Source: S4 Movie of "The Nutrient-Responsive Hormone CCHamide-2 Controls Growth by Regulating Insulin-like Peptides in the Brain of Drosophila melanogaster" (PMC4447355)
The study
The authors ask how peptide hormones from peripheral tissues such as fat body and gut communicate with the brain in Drosophila melanogaster larvae, focusing on the peptide CCHa2, its receptor, and the insulin-producing cells (IPCs), which lie in bilateral clusters in the anteromedial brain.

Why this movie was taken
It belongs to a set in which cultured brain explants receive different peptides in the bath. Here a wild-type late third-instar brain (dilp2-GAL4/UAS-GCaMP6s), dissected in PBS with ring gland and imaginal discs removed, is given nociceptin, a mammalian peptide used for comparison (final 10^-9 M). GCaMP6s, a calcium sensor brighter when calcium rises, is expressed in the IPCs. Single panel, spinning-disc confocal, 20x objective, pseudocoloured by intensity (colour scale not given; apparently black/blue low, purple, then orange/yellow high). Acquired at 250 ms per frame; the movie has 240 frames, but whether frames were skipped is not stated. No clock, scale bar or mark of peptide addition is known.

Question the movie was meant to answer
Does the calcium signal in these cells change over the recording with nociceptin, and if so how, when and in which cells?

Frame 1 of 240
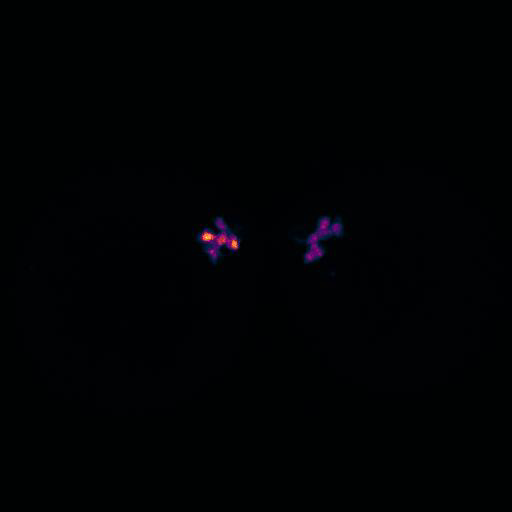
The insulin-producing cells (IPCs) of this larval brain form two clusters, one on each side of the midline. These peptidergic neurons, roughly seven per hemisphere in other work, package insulin-like peptides such as Dilp2 into dense-core vesicles. In the intact larva their axons reach the ring gland and aorta, where release into the haemolymph promotes growth when nutrition is good. Depolarisation opens voltage-gated calcium channels, and some peptide receptors also raise calcium through G proteins. Cytosolic calcium, reported here by GCaMP6s, is therefore a proxy for activation, not a measure of secretion. With gut, fat body and ring gland gone, the explant asks whether bath nociceptin alters IPC calcium, either directly through a fly receptor or through other brain neurons.

At this moment the IPCs are not uniform. In one cluster, two cells at opposite edges give a strong GCaMP6s signal and one between them is intermediate, while their neighbours are dim; the contralateral cluster is evenly low. The bright cells may hold higher calcium from spontaneous activity or an early response, but unequal sensor expression or focal depth could look the same in one frame. Because peptide addition is unmarked, this cannot be assumed to be an unstimulated baseline; changes within each cell will be more informative.

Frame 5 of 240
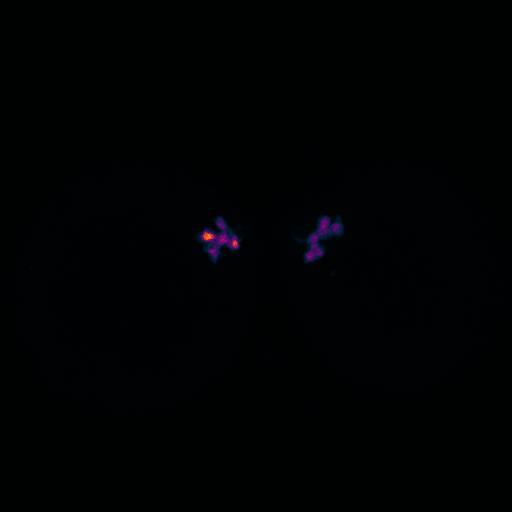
The insulin-producing cell nearest the midline loses calcium fastest, as though the recording opened on the falling side of a transient, while every other cell dims too. Over these four frame steps (about 1 s if none were skipped) GCaMP6s falls by roughly a quarter on the display scale in the medial cell and by about a fifth in the central and lateral cells. The dim cells of this cluster and the contralateral cells also lose a tenth or more.

A fall shared by bright, dim and contralateral cells is unlikely to be calcium alone. Companion recordings of other brains open with a drop of similar size, so bleaching or settling of the sensor under the new light probably accounts for much of it. Only the extra loss, clearest in the medial cell, favours raised calcium at the start. There calcium entry has probably slowed, and plasma-membrane pumps, exchangers and SERCA uptake into the ER are clearing the ion, with GCaMP6s's slow calcium release smoothing the decline. The onset was not recorded, so nothing here links it to nociceptin, and the shared timing is no evidence of coupling between cells.

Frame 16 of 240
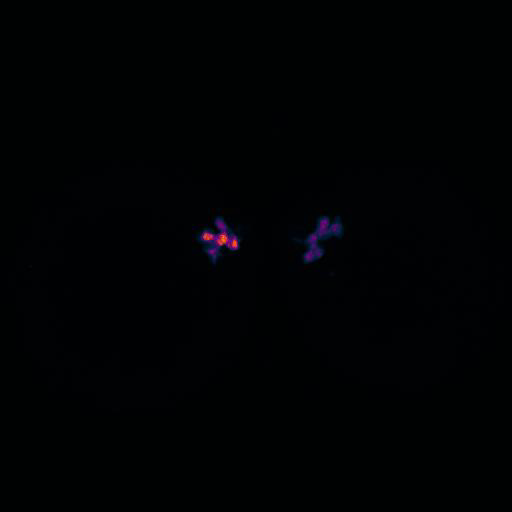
Two insulin-producing cells of the active cluster have begun a new calcium rise, so their activity waxes and wanes within seconds. The central cell turns first, at about frame 7, while GCaMP6s in the cell nearest the midline is still falling. The medial cell turns from about frame 11, roughly 1 s later if no frames were skipped, and both are bright by frame 16. The lateral cell drifts down instead, and the other neighbours stay low.

The contralateral cluster is not wholly silent. As the central cell turns, one contralateral cell brightens modestly over frames 6 to 9 and fades by about frame 14, while its neighbours keep dimming, so it probably had a small transient of its own.

The central and medial cells may share input or be weakly coupled with a lag, but the lateral cell follows its own course. Opposite changes in adjacent cells argue against focus drift. Renewed firing that opens voltage-gated calcium channels is the likely source, since in adult IPCs fluorescence rises match action potentials (PMC11893105); store release remains possible. Staggered rises in so few cells resemble spontaneous activity more than a uniform peptide response, but addition time remains unknown.

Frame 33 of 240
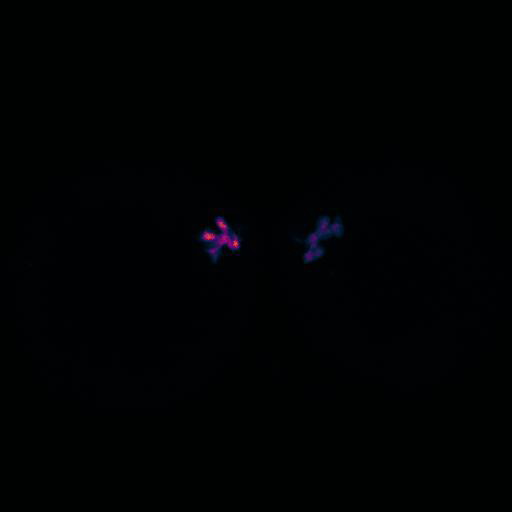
A fourth insulin-producing cell has joined the activity while the central and medial cells come down from their transients, so raised calcium is now spread across more of this cluster. The newcomer, a previously dim cell bordering the central one, brightens gradually from about frame 20 and is strongest by frames 30 to 33. The central cell fades from about frame 20 to well below its earlier level by frame 33. The medial cell peaks at about frame 24 and eases back from frame 26. The lateral cell declines only slightly, and the remaining dim cell barely changes.

These staggered courses suggest that each cell has its own firing and clearance, perhaps with weak coupling or common input setting the order. In adult flies IPC clusters can be synchronised in some recordings and independent in others (PMC11893105). The slow rise probably reflects accumulating spikes rather than one brief burst.

The contralateral cells all dim, most of them by about a tenth and the one that flared earlier by about a quarter. Bleaching could explain the common part, and calcium clearance the extra loss in that one cell. Recruitment of a new cell leaves a delayed peptide effect possible, but staggered activity still fits spontaneous firing at least as well.

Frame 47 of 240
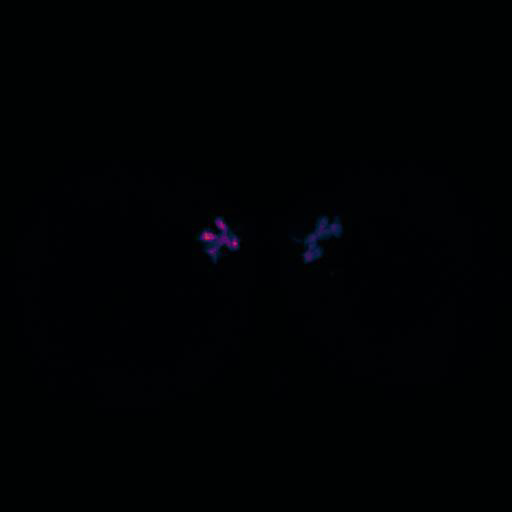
The insulin-producing cells of the active cluster return toward lower calcium, and no new cell joins, while the whole explant is disturbed. The central cell declines steadily and is near its dim neighbours by about frame 40. The medial and fourth cells stay raised until about frame 40 and are clearly lower once the image settles, so their firing probably ends during the disturbance and pumps and ER uptake then clear the ion. The long plateau of the fourth cell suggests sustained spiking.

Two shared dips should not be read as coordinated inhibition. All cells dim and shift at frames 34 to 35 and rebound at once; both clusters then blur together at frames 41 to 46 and sharpen by about frame 47. That is mechanical movement and a focus change.

Companion recordings given other peptides show their largest jolt in the same part of the movie, between frames 31 and 41. Probably this is the peptide being added to the bath, at about 8 to 10 s if no frames were skipped, although no mark confirms it. On that reading the earlier transients were spontaneous. The contralateral cells are only dimmer afterwards, so no immediate bilateral activation follows.

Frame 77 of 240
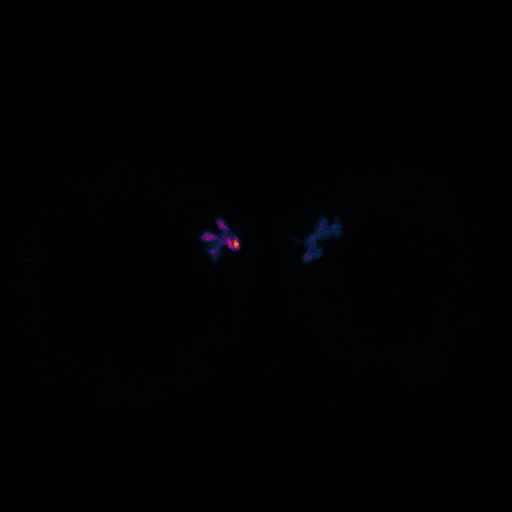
The insulin-producing cell nearest the midline has fired up again after a lull, while its neighbours keep declining. From frame 47 to about frame 67 (roughly 5 s if none were skipped) no cell starts a clear transient. Then GCaMP6s in the medial cell climbs sharply from about frame 68 and is far higher by frame 77, probably because renewed spiking admits calcium faster than pumps and ER uptake remove it.

A lobe beside it, on the side facing the central cell, brightens over the same frames without a visible lag. It may be part of the medial cell or an immediate neighbour; image compression places a block edge between them, so they cannot be separated. The central cell itself, so active earlier, rises hardly at all, no more than spilled light would give. This weakens the earlier suggestion that the central and medial cells share input or are coupled.

The lateral cell fades slowly, and the contralateral cells also dim slightly, so bleaching may add to calcium clearance. If the peptide went in during the disturbance at frames 33 to 47, this rise follows it by several seconds. But it involves the same cell that fired before, so recurrent spontaneous activity explains it at least as well; a peptide effect on this cell alone cannot be excluded.

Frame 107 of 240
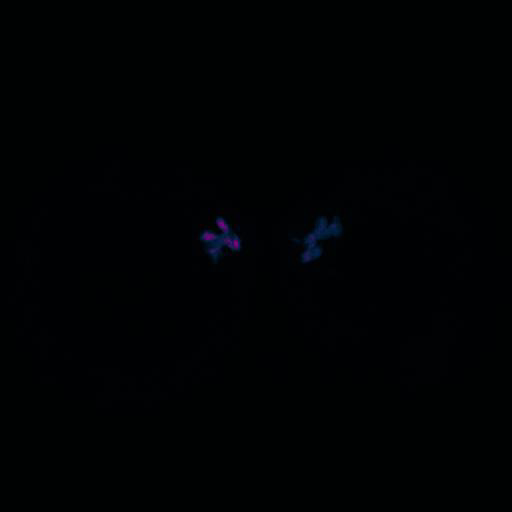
The medial insulin-producing cell ends its latest transient, but not completely, and the cluster enters another lull. Its GCaMP6s signal peaks at about frame 80, falls over the next ten frames or so (about 2.5 s if none were skipped), and from about frame 94 holds nearly level. Spiking probably stopped or became sparse, and pumps, exchangers and ER uptake cleared calcium. GCaMP6s itself unbinds over about a second, so the true calcium fall may have been faster. The level it holds is still as high as in the lateral and fourth cells and well above the dim ones, so some calcium entry may continue.

The lobe beside the medial cell falls with it, as expected if it is part of that cell or a tightly linked neighbour. The central cell also dims slightly, which less spilled light and its own slow fade could explain. The other cells of this cluster and the contralateral cells only drift slightly down, which argues against a focus shift and leaves room for bleaching.

No cell starts a clear new transient by frame 107. If nociceptin entered at the earlier disturbance, some 15 s have passed without it driving lasting activity across the IPCs.

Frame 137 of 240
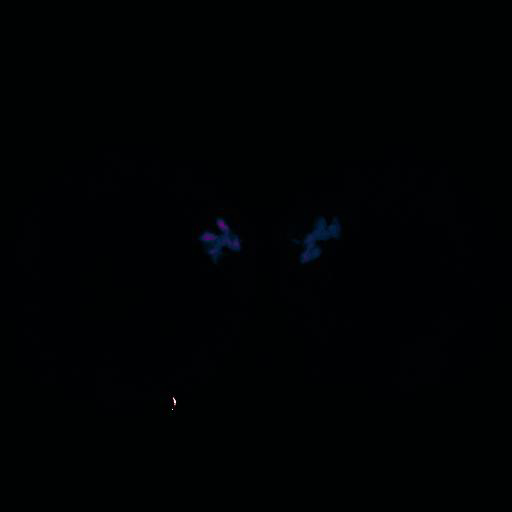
The medial insulin-producing cell steps down a second time, and with that the last clearly raised calcium in the cluster ends. After holding a modest plateau, its GCaMP6s signal drops again between about frames 112 and 118 (1.5 s if none were skipped), and by frame 137 it is near the level of its dim neighbours. The lobe beside it follows. The plateau was therefore probably calcium kept up by sparse firing, which now stops, leaving pumps and ER uptake to bring the cell to rest. Bleaching alone would not produce so quick a step in one place.

The central cell fades only a little and was already low. The lateral and fourth cells fade slowly and are now the brightest, which suggests steadier calcium or more sensor. The contralateral cells also dim slightly, so bleaching probably contributes. Small ups and downs are no larger than compression flicker, so I would not call them spikes.

No cell on either side has started a rise since the medial cell's last transient began near frame 68. That gives no sign of activation by nociceptin; suppression is conceivable, but spontaneous pausing or run-down would look the same.

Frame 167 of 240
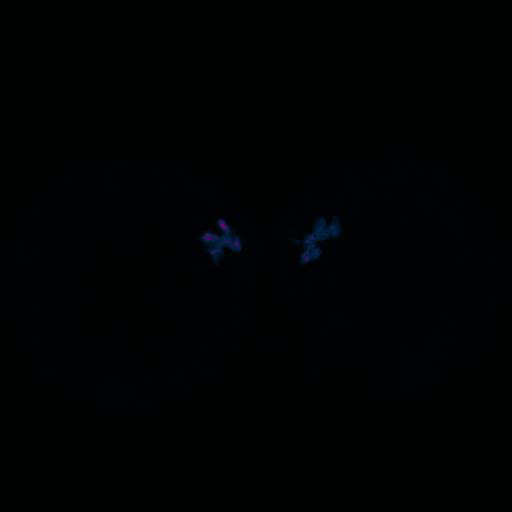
The insulin-producing cells remain quiet on both sides: no cell starts a transient, and the active cluster appears to have reached a resting state. GCaMP6s in the medial and central cells has stopped falling appreciably and stays near the level of their dim neighbours, so calcium entry and removal are probably about balanced there. The lateral and fourth cells are still the brightest but fade a little further, without any steep step. That slow loss could be residual calcium clearance or bleaching; these frames cannot separate them.

The contralateral cells hold an almost constant low signal. Healthy but silent cells and cells unable to respond would look alike, since nothing here tests excitability.

It is now about 50 frames (12 s if none were skipped) since the medial cell's last step down, and nearly 100 since any cell began a rise. If nociceptin is present, it is not raising IPC calcium, but the silence cannot be credited to inhibition by the peptide: firing was already waning, and no vehicle recording shows how such a brain would have behaved without it.

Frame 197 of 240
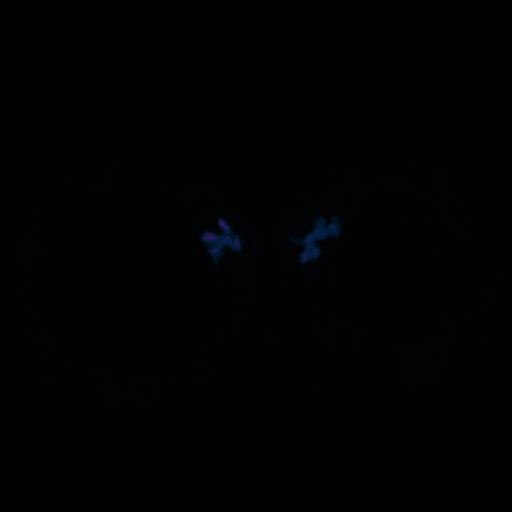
The insulin-producing cells stay silent on both sides, with no new transient in any cell. GCaMP6s in the fourth and lateral cells drifts down a little further, the fourth cell somewhat more, so the cluster is becoming more uniform. The medial and central cells stay close to their dim neighbours, with only frame-to-frame flicker.

The contralateral cells, all but one of which never showed a clear transient, now also lose a little signal. A slow fade shared by active and inactive cells is better explained by bleaching than by calcium clearance alone, which would probably have finished within seconds of the last firing. The brighter lateral and fourth cells may therefore simply hold more sensor, although a slightly higher resting calcium is not excluded.

About 80 frames (20 s if none were skipped) have passed since the medial cell's last step down. The silence still offers no evidence that nociceptin excites these cells, and cannot distinguish inhibition from spontaneous quiet or run-down of the explant.

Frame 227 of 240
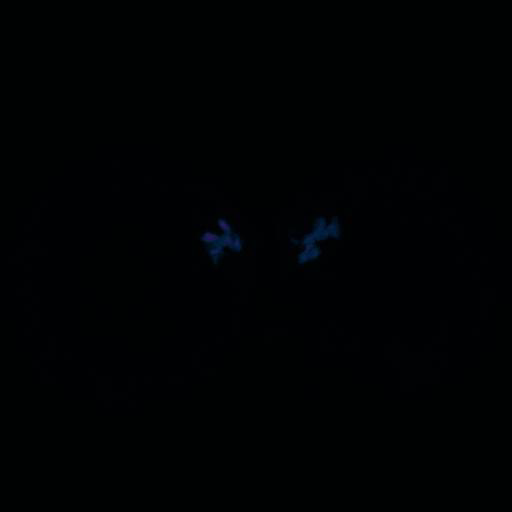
The insulin-producing cells stay quiet in both clusters, with no transient in any cell. GCaMP6s in the lateral and fourth cells is still slightly above that in their neighbours and ends a little lower, while the medial, central and contralateral cells show only flicker and at most a slight dimming. Calcium entry and removal therefore still seem balanced, and the small loss fits the bleaching suggested earlier.

All clear rises began in the first third of the recording, nearly all in one cluster, and the last raised calcium ended near frame 118, some 27 s ago if no frames were skipped. If nociceptin entered at the early disturbance, it has been present for about 45 s without a detectable general rise. In the companion wild-type brain given CCHa2, both clusters climb steeply within about 25 s of the similar jolt, so IPCs in this kind of explant can respond in that time. Perhaps larval IPCs and their inputs lack a receptor that answers nociceptin at this dose. The mammalian receptor couples to Gi/o and usually lowers firing (PMC8657682), so an effect, if any, might have been inhibition. Without a later stimulus that excites these same cells, an unresponsive or run-down explant would look alike.

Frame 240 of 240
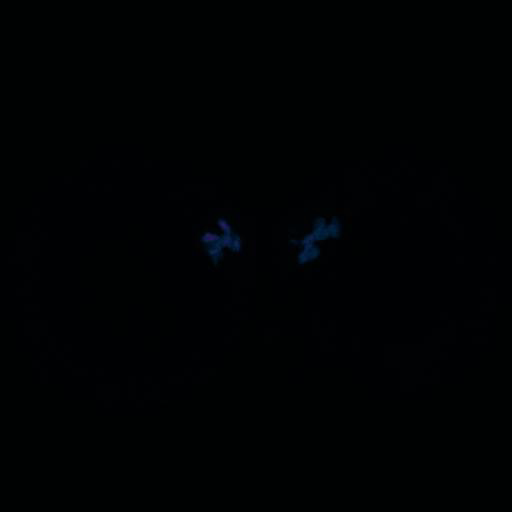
The insulin-producing cells end the recording at rest, with no calcium transient in either cluster. GCaMP6s in the medial and central cells only flickers from frame to frame, the lateral and fourth cells remain slightly above their neighbours, and the contralateral cells are unchanged or marginally dimmer, in keeping with slow bleaching. The quiet spell has lasted about 120 frames since the medial cell's last step down (30 s if none were skipped).

Over the whole movie, calcium therefore changed as staggered transients in a few cells of one cluster, with one small contralateral flare, all starting early, followed by silence. Probably these cells fired spontaneously or on local network input and then stopped. Most of this activity came before the disturbance that probably marks peptide addition; afterwards only the medial cell and the lobe beside it rose again. A peptide acting through a receptor shared by all IPCs would be expected to raise calcium in more cells, on both sides, as in the companion wild-type brain given CCHa2. Nothing like that appears. The movie thus gives no sign that nociceptin excites the IPCs, but without a confirmed addition time, an excitatory test of this same brain or repeats, it cannot rule out a weak, slow or inhibitory effect, or run-down.

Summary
The insulin-producing cells (IPCs) are neurosecretory neurons. Their firing opens calcium channels, and calcium can trigger release of insulin-like peptides; GCaMP6s reports the calcium, not the secretion. Times assume no skipped frames.

One cluster was active early. Three cells were bright at frame 1; all cells on both sides dimmed over the first second, the medial cell most, and much of this was probably bleaching. The central cell rose again from frame 7 and the medial cell from frame 11, and a fourth cell joined by frames 30-33 (about 8 s). One contralateral cell flared slightly at frames 6-11. The central cell was low by frame 40, and the medial and fourth cells fell during a mechanical disturbance with focus loss at frames 33-47 (8-12 s). The medial cell, with a lobe beside it but not the central cell, rose once more from frame 68 to a peak near 80 (17-20 s). It fell by about frame 92 to a plateau, then dropped again at frames 112-118 (28-30 s). No cell rose after that through frame 240 (60 s); all only faded. Probably a few cells fired spontaneously or on local input, then stopped while pumps and ER uptake cleared calcium; bleaching likely added to the slow fade.

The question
This movie answers the question partly. The calcium signal does change: staggered rises occur in the central, medial and fourth cells of one cluster (frames 7-33), with a small one in a contralateral cell, and the medial cell rises again (frames 68-80). No sustained or bilateral increase appears, so there is no sign that nociceptin generally excites IPCs. Addition is unmarked, but companion recordings with other peptides show their largest jolt at frames 33-41, so the disturbance here probably marks it. On that reading most of the activity preceded the peptide, and about 48 s of exposure brought only one rise, in a cell that had fired before. The companion wild-type brain given CCHa2 brightened strongly in both clusters within about 25 s of its jolt. The later silence could still be inhibition, a spontaneous pause or run-down. In the ghrelin companion a clear rise came only in the last few seconds, so a slow effect could also be missed. One brain, without vehicle or a later excitatory stimulus, cannot separate these.

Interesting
1. The central cell led the medial cell by about 1 s early on, yet stayed low when the medial cell fired again. Any shared input or coupling is therefore weak or intermittent. Confidence is low, since light spills between adjacent cells and the lobe beside the medial cell is unresolved. Adult IPC clusters are likewise synchronised only in some recordings (PMC11893105). Paired recordings, or imaging at higher resolution with gap-junction or synaptic blockers, would test this.

2. Large transients occurred in only one cluster, with one small contralateral flare. IPCs may differ in excitability or input, or dissection may have harmed one side. I am confident of the asymmetry here, but not of its cause. Repeated brains, followed by high potassium to test that both sides can respond, would help.

3. Activity gave way to about 30 s of silence, while the contralateral cells faded more in the first 33 frames than in the last 70. IPC firing and resting calcium may settle after dissection or illumination, though bleaching could explain the fade; the companion brains also open with a quick drop. The mammalian nociceptin receptor couples to Gi/o and usually lowers firing (PMC8657682), so inhibition deserves a test. I am sure of the silence and unsure of its cause. Longer recordings with vehicle, varied light doses and a calcium-insensitive reference fluorophore would help.

